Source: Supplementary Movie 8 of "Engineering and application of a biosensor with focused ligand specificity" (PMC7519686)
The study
The authors work with LysG, a transcriptional regulator of the bacterium Corynebacterium glutamicum that detects the basic amino acids lysine, histidine and arginine. They study its structure and ligand binding, and compare a biosensor carrying the original LysG (pSenLys) with one carrying an engineered LysG (pSenHis).

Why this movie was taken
It is one of a set following single cells of both sensor strains as they grow with or without added dipeptides. The title card names strain ATCC 13032 ΔlysEG pSenLys, which lacks the chromosomal lysE and lysG genes and carries the original sensor on a plasmid. Yellow is EYFP, made from the lysE promoter when LysG is activated, overlaid on grey phase contrast. Cells grow as a monolayer in a 50 × 50 µm chamber about 1 µm high, between medium supply channels. In the dipeptide experiments, cells first grow in CGXII glucose medium, then receive 3 mM dipeptide. Which dipeptide was used here is unsure (possibly L-Arg-L-Ala). Images every 10 min; printed clock in hours, 35.8 h at the end. Scale bar 10 µm.

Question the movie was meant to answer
How do growth and EYFP fluorescence of individual pSenLys cells behave over time under this condition?

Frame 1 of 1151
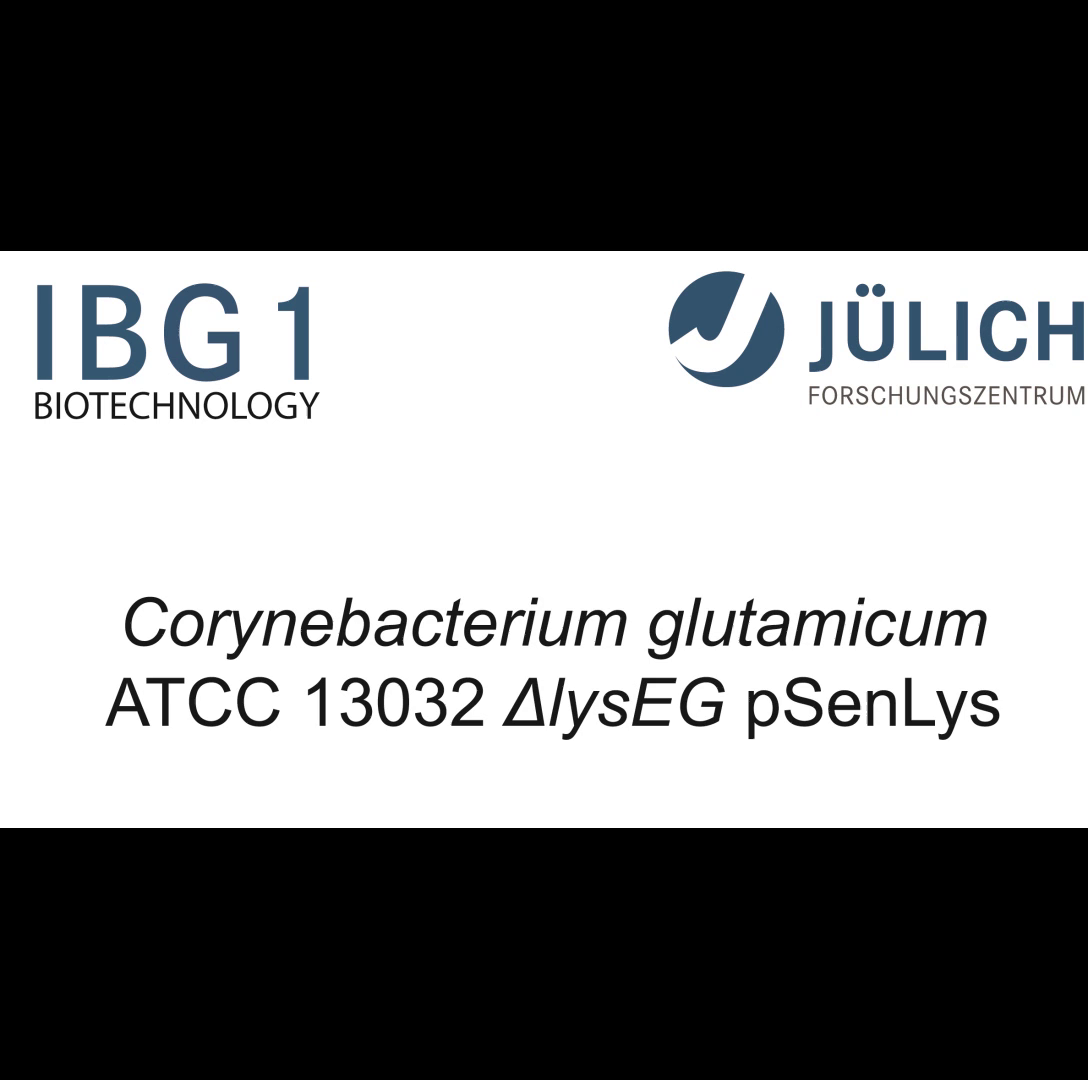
The system is a Corynebacterium glutamicum strain that reports its own internal pool of basic amino acids. In wild-type cells, LysG, a LysR-type regulator, binds lysine, arginine or histidine and switches on lysE, whose product exports lysine and arginine and so keeps those pools from rising to harmful levels. The title card names ΔlysEG pSenLys: these cells lack the chromosomal exporter and regulator, and the plasmid supplies original LysG together with EYFP driven by the lysE promoter. LysG can therefore still sense its ligands, but the cells cannot relieve accumulation through LysE.

Dipeptides provide a way to load the cytoplasm: in C. glutamicum they are taken up and cut by peptidases, releasing amino acids inside. If the peptide here carries arginine, as it may, EYFP should rise with LysG activation, and growth might slow if the pool becomes too large. EYFP is generally stable, so its brightness will reflect synthesis balanced against dilution by growth and division, and will lag behind the amino acid pool.

No cells are shown yet, so their starting growth and sensor state are unknown. The coming frames should show whether individual cells and their descendants respond together or differently.

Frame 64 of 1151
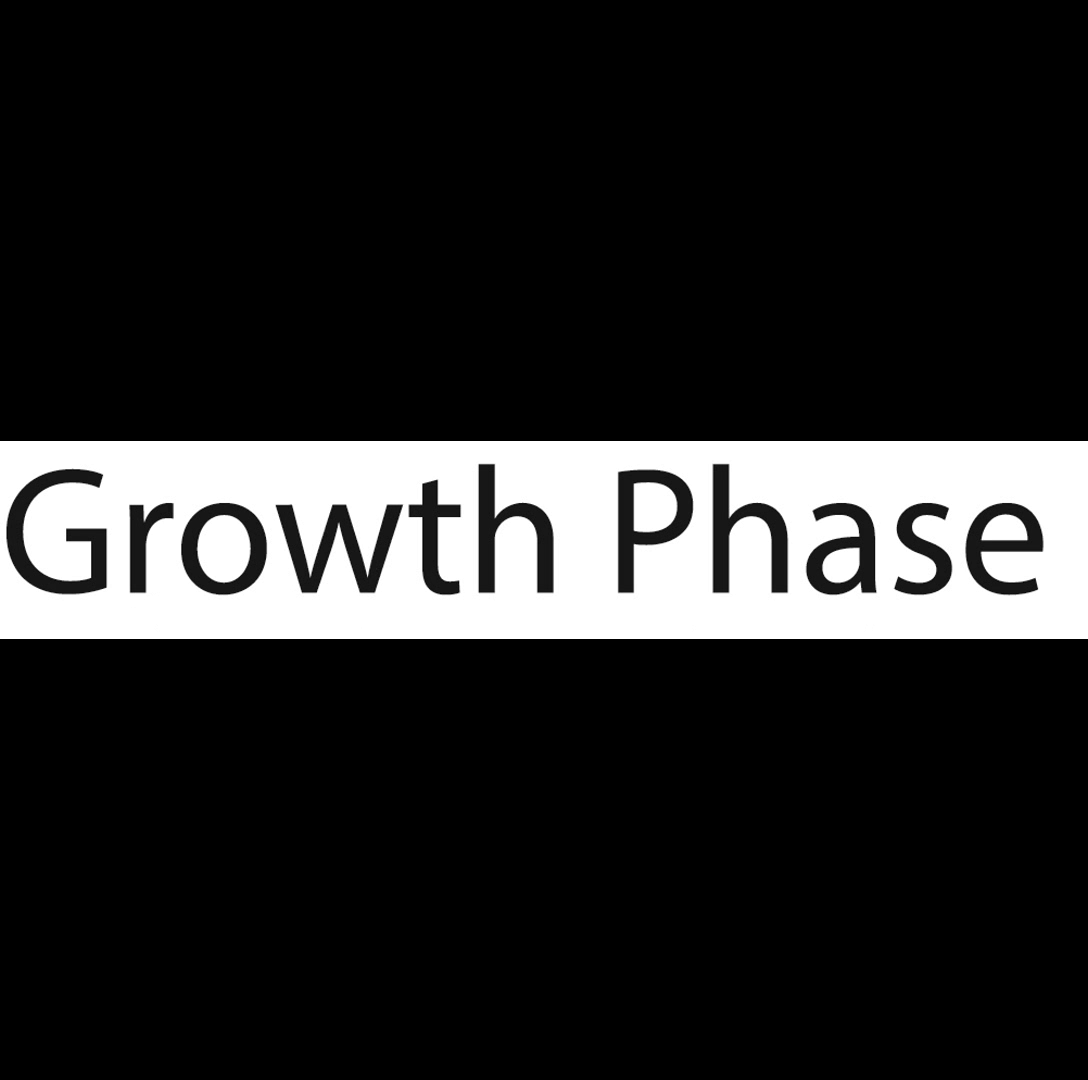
The cells are about to enter a stretch titled "Growth Phase", probably the period on CGXII glucose before any dipeptide arrives; no bacteria are visible yet, so neither growth nor sensor state can be judged. In that medium C. glutamicum makes its own lysine, arginine and histidine from glucose and ammonium, and feedback inhibition, such as lysine plus threonine acting on aspartate kinase, normally holds these pools low. LysG should then be mostly without ligand and EYFP should stay near background, even without LysE, because little surplus needs exporting.

This phase therefore sets each cell's own baseline: its elongation and division rate, and its resting lysE promoter activity. Cells already bright here would point to leaky expression, plasmid copy differences or EYFP inherited from the preculture, rather than a response to peptide.

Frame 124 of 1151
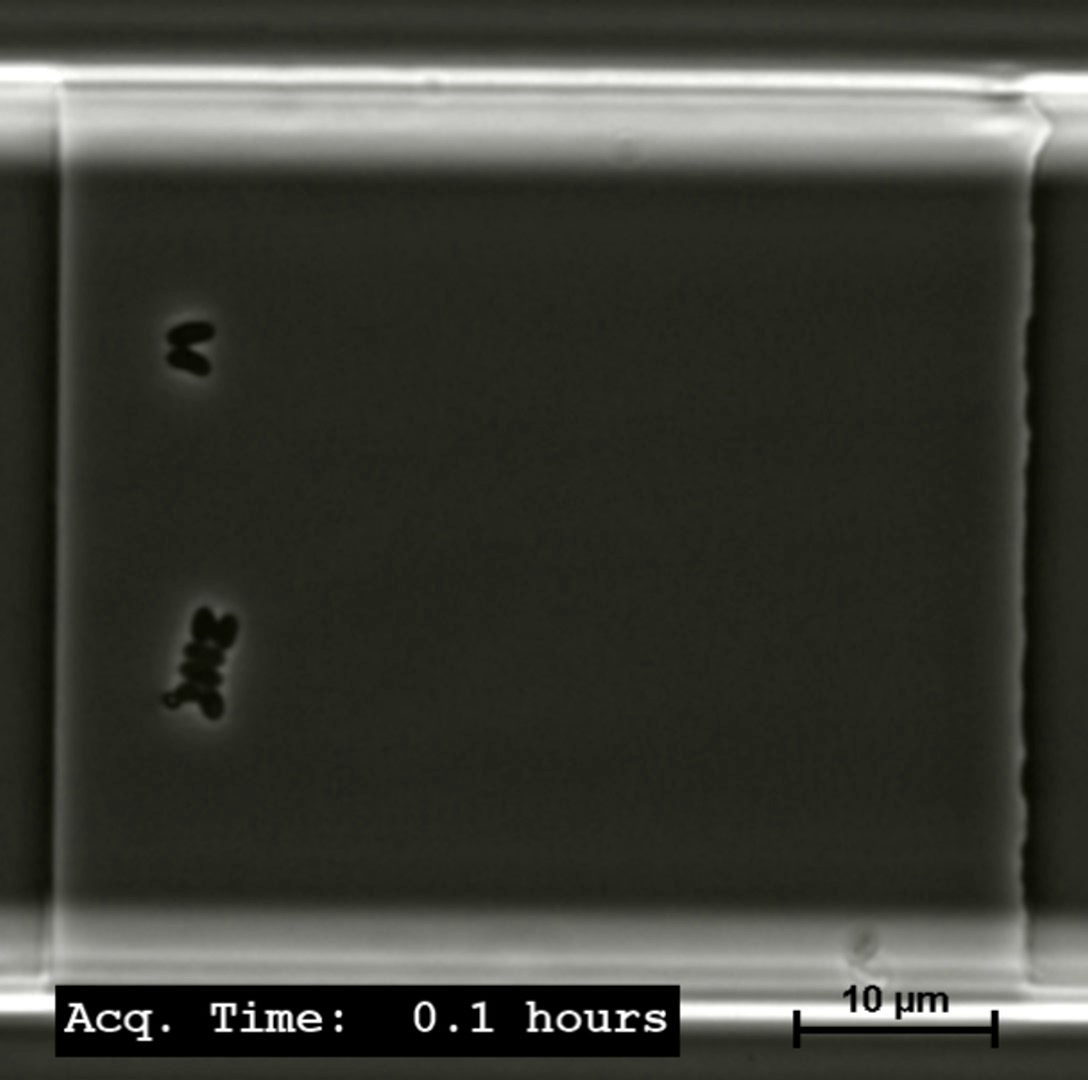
The founders are three small groups of short rods, and none shows EYFP above background at 0.1 h. That fits LysG sitting mostly without ligand while amino acid pools are low, and it argues against bright reporter carried over from the preculture. Weak promoter activity could still lie below the display threshold.

One founder is a pair of cells, each about 2 µm long, joined at one end in a V; the second is a stacked cluster of roughly half a dozen cells; the third is a cell or two lying at the edge of one channel, where the chamber rim makes it hard to see. Angled pairs are the mark of snapping division: in C. glutamicum the septum completes first, then the outer envelope tears on one side while the other acts as a hinge. The paired sisters have therefore probably divided recently, before or during loading, and stayed attached.

This is the first view of the cells, so their growth rate is not yet known. New wall in this species is added at the poles, so growth should show as elongating rods and further angled pairs.

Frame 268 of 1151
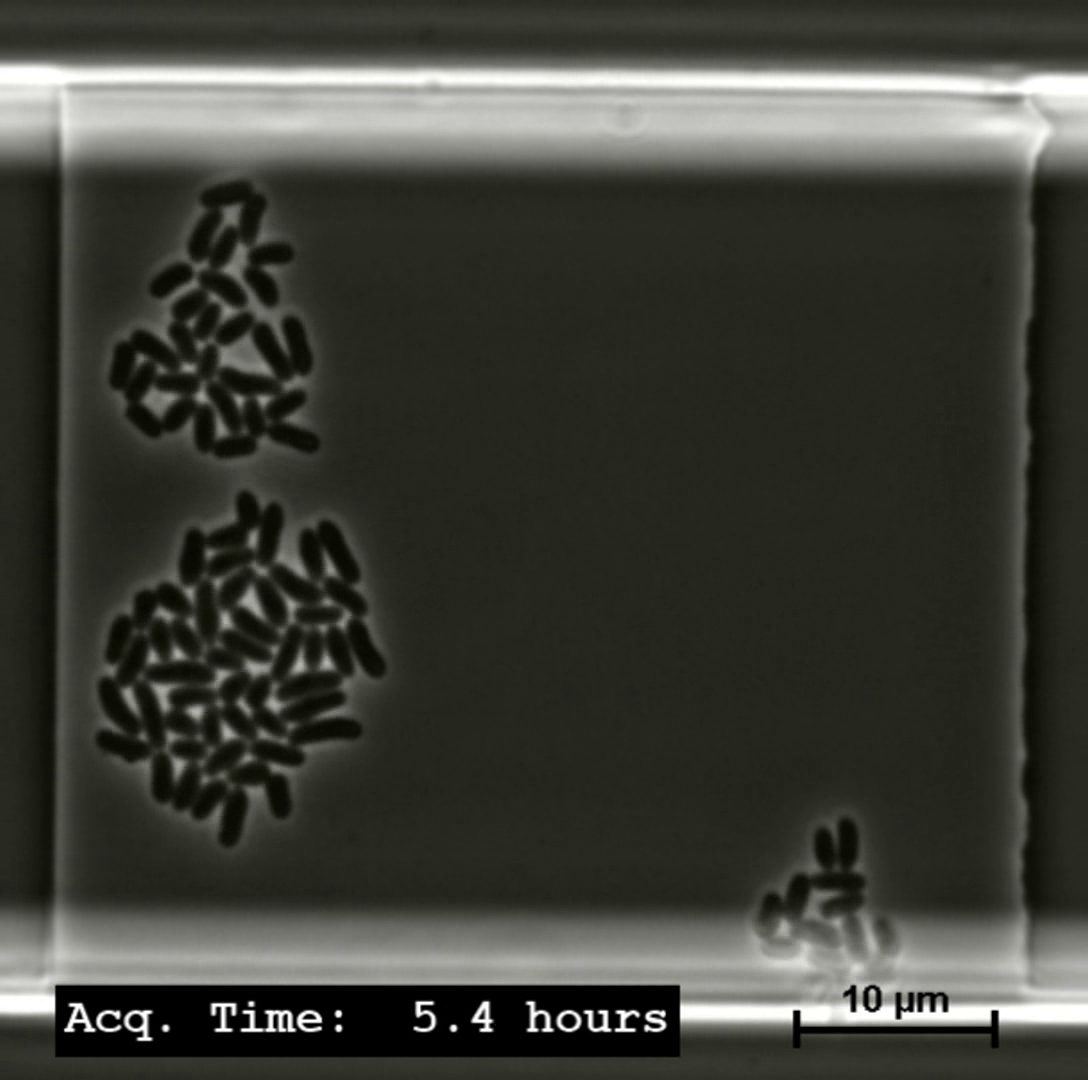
The cells are in fast, balanced growth, and their LysG sensor stays off: by 5.4 h no cell shows EYFP above background. The two sister rods lengthen and become four by 1.1 h and about eight by 2.7 h, then reach nearly thirty. That is just under four doublings, about 1.4 h each. The larger cluster grows from six or seven cells to about fifty, nearly three doublings at roughly 1.8 h each, and the founder at the channel edge now has around ten descendants. Founders therefore differ in pace; some of the clustered cells may have started more slowly after loading. Repeated V-shaped pairs and angular gaps fit continued snapping division.

Losing LysE costs these cells no obvious growth here, presumably because feedback control keeps basic amino acids low. Rapid growth would also dilute weak EYFP expression, so darkness does not prove zero promoter activity.

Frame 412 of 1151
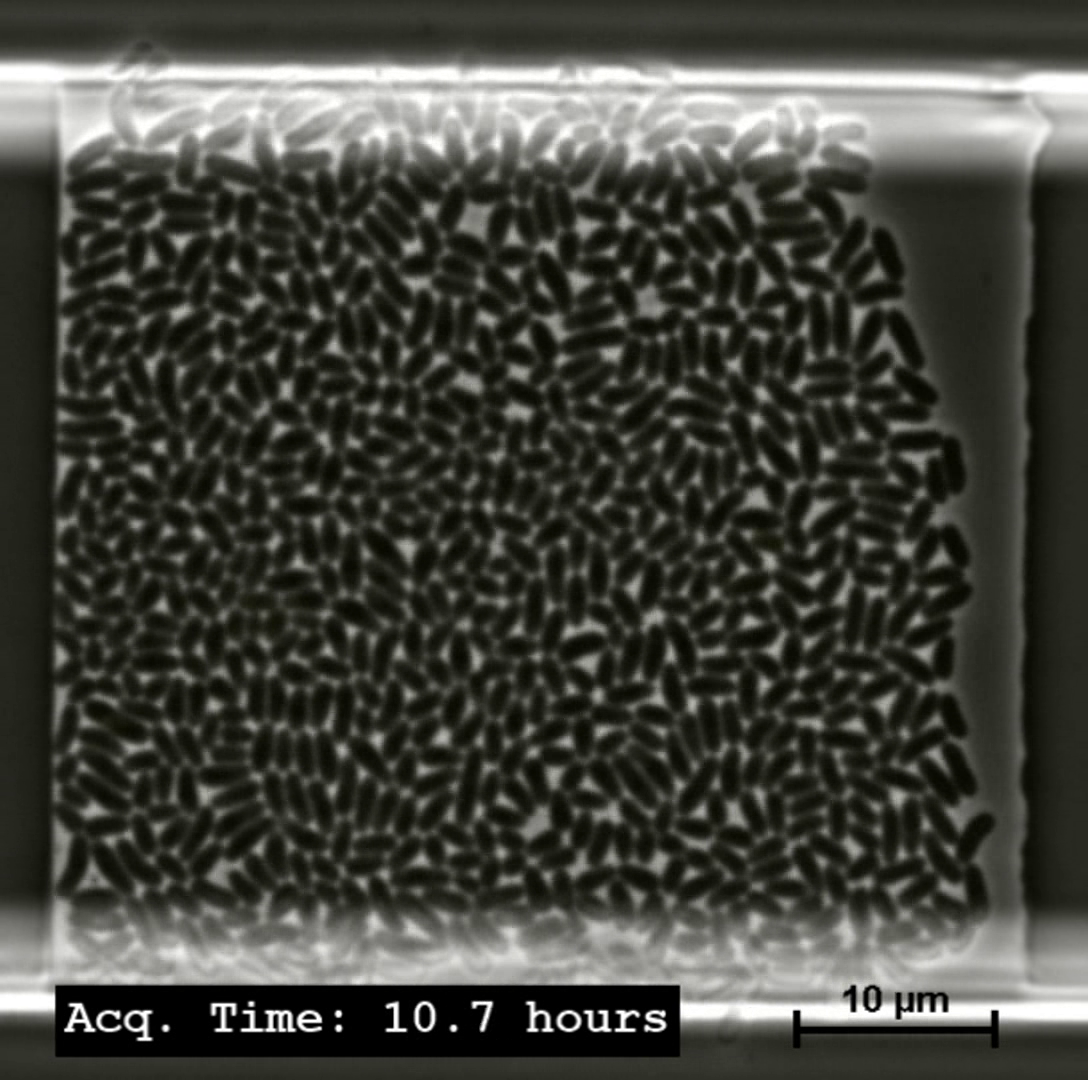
The descendants fill most of the chamber, but growth is probably no longer balanced across the population. The two larger colonies meet by 6.1 h, absorb the third by 9.7 h, and reach roughly a thousand cells by 10.7 h. Cells are pushed into a supply channel from 8.1 h, so the slowing spread of the free front partly reflects outflow rather than slower division.

Since 9.7 h, cells deep in the monolayer have become shorter and more tightly packed, while those at the open front and near the channels stay longer. Dense neighbours probably consume glucose or oxygen before these diffuse to the middle, so interior cells elongate less while continuing divisions already under way. Crowding pressure could contribute.

No cell shows clear EYFP, so even this density and apparent limitation have not raised basic amino acids enough to switch LysG on visibly. Nothing shown indicates that dipeptide has arrived.

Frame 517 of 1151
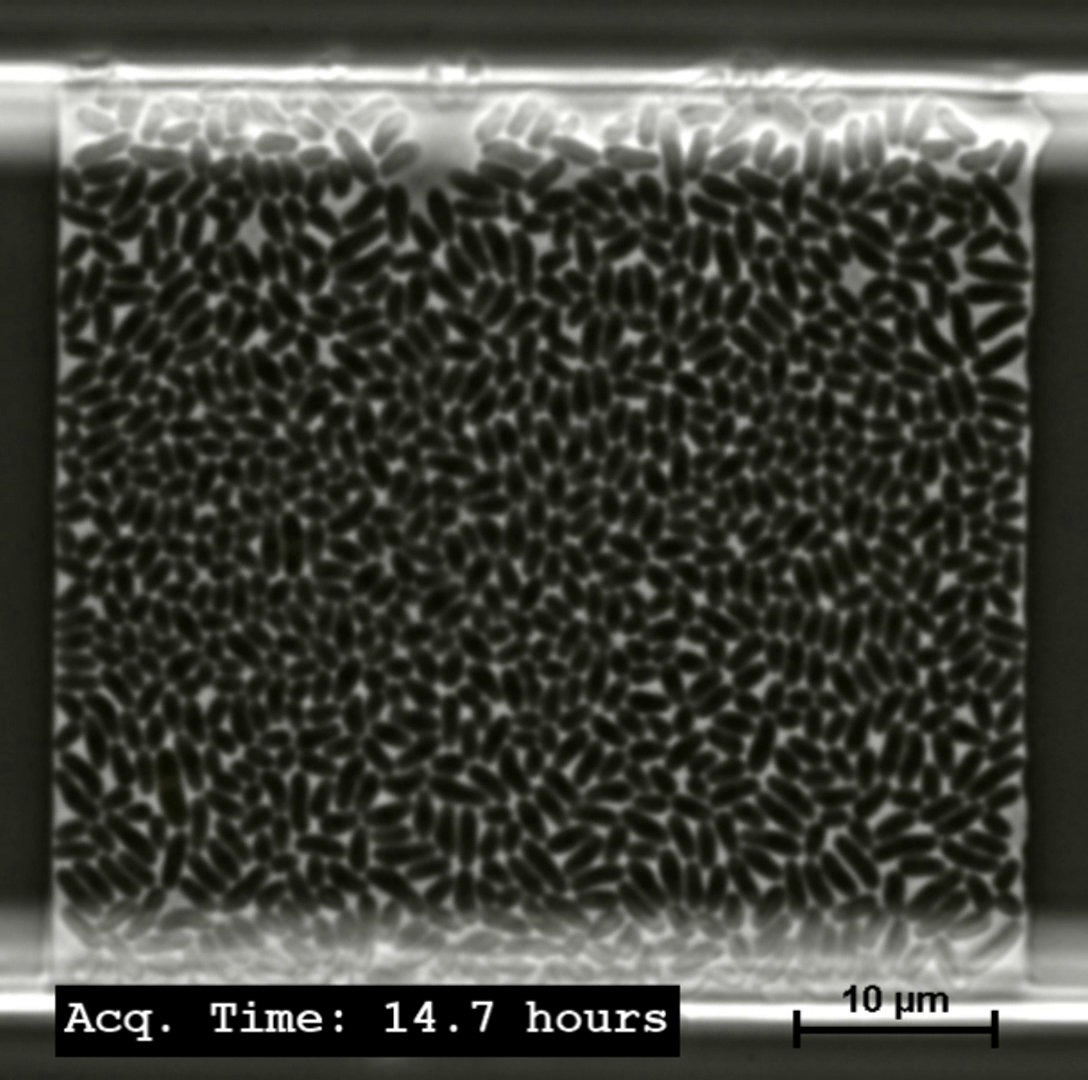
The population has filled its chamber and now behaves like an overflowing culture: the last open strip closes between 12.4 and 13.0 h, after which new cells can be accommodated only if others are pushed out into the channels. Cells at both channel mouths keep rearranging, and a patch beside one channel has emptied by 14.7 h, so growth and outflow probably continue.

The shortest cells now form a band midway between the two channels, and it reaches the wall where longer cells stood while the front was open. This fits nutrients or oxygen entering from both channels and being used up on the way in. Pressure should also peak midway between the two exits, so crowding remains a rival explanation.

Very faint EYFP marks an unusually long cell near one side wall at 14.7 h, and barely a second cell in the interior. A spot as faint stood near the opposite wall at 12.7–13.0 h but has since faded or left. Slower dilution, plasmid copy differences or local amino acid surplus could explain these. With nearly all neighbours dark, it does not yet look like a shared dipeptide response.

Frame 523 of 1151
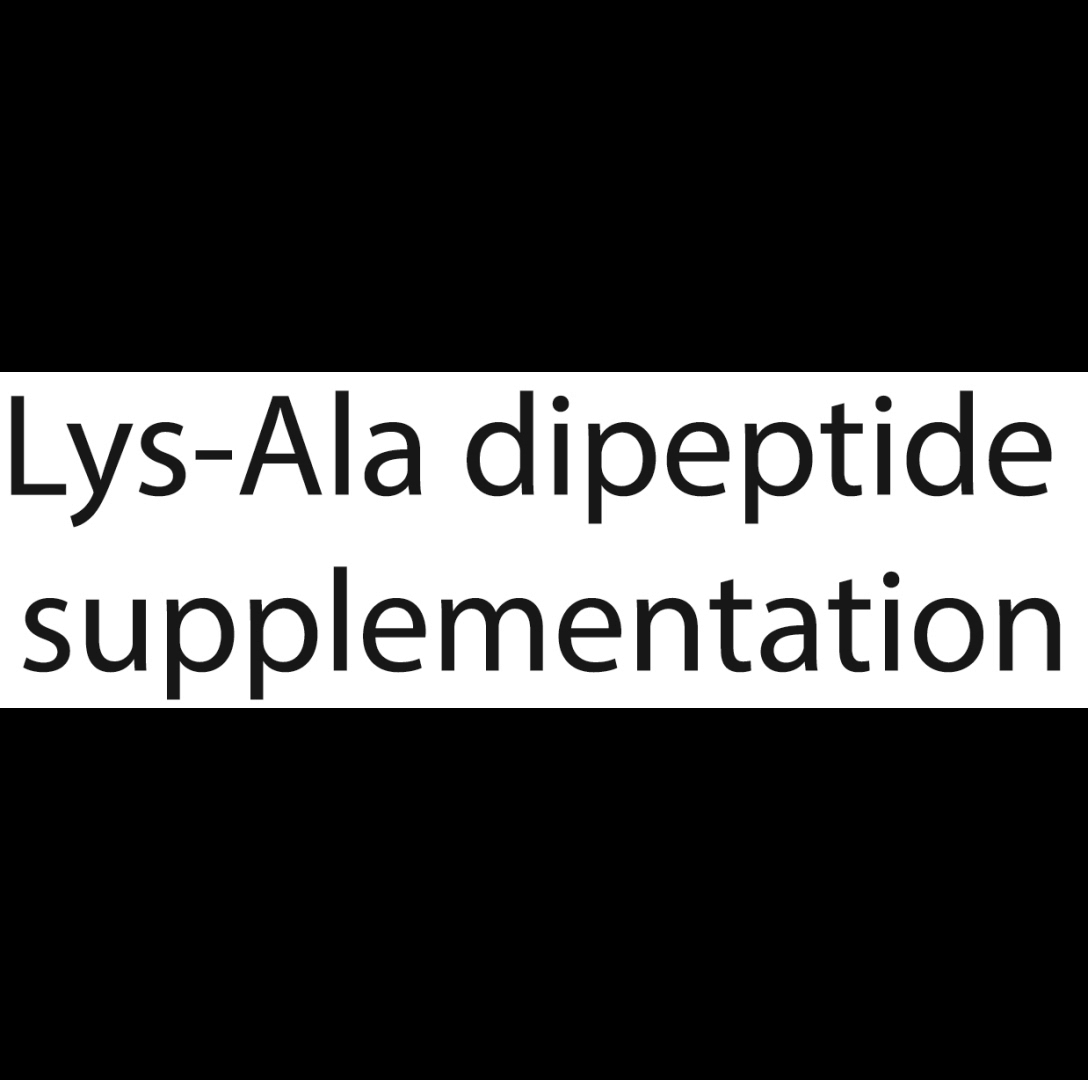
The cells now meet the challenge the experiment was built around: the medium switches to one carrying Lys-Ala, so my earlier suggestion of an arginine peptide was wrong, and lysine is the ligand being loaded. No cells are shown here, so uptake, growth and sensor response cannot yet be judged. The faint EYFP in a few cells at 14.7 h comes before this announced switch, which supports reading it as background variation.

In other work, C. glutamicum imports Lys-Ala and cuts it inside; alanine enters metabolism, but lysine cannot be degraded and normally leaves through LysE. Mutants without LysE accumulate lysine to extreme levels and stop growing. Here, lysine should therefore bind LysG and raise EYFP, while any slowing of growth would reduce its dilution. If consumption limits how far peptide penetrates, cells near the channels should probably respond before the short, crowded cells midway between them.

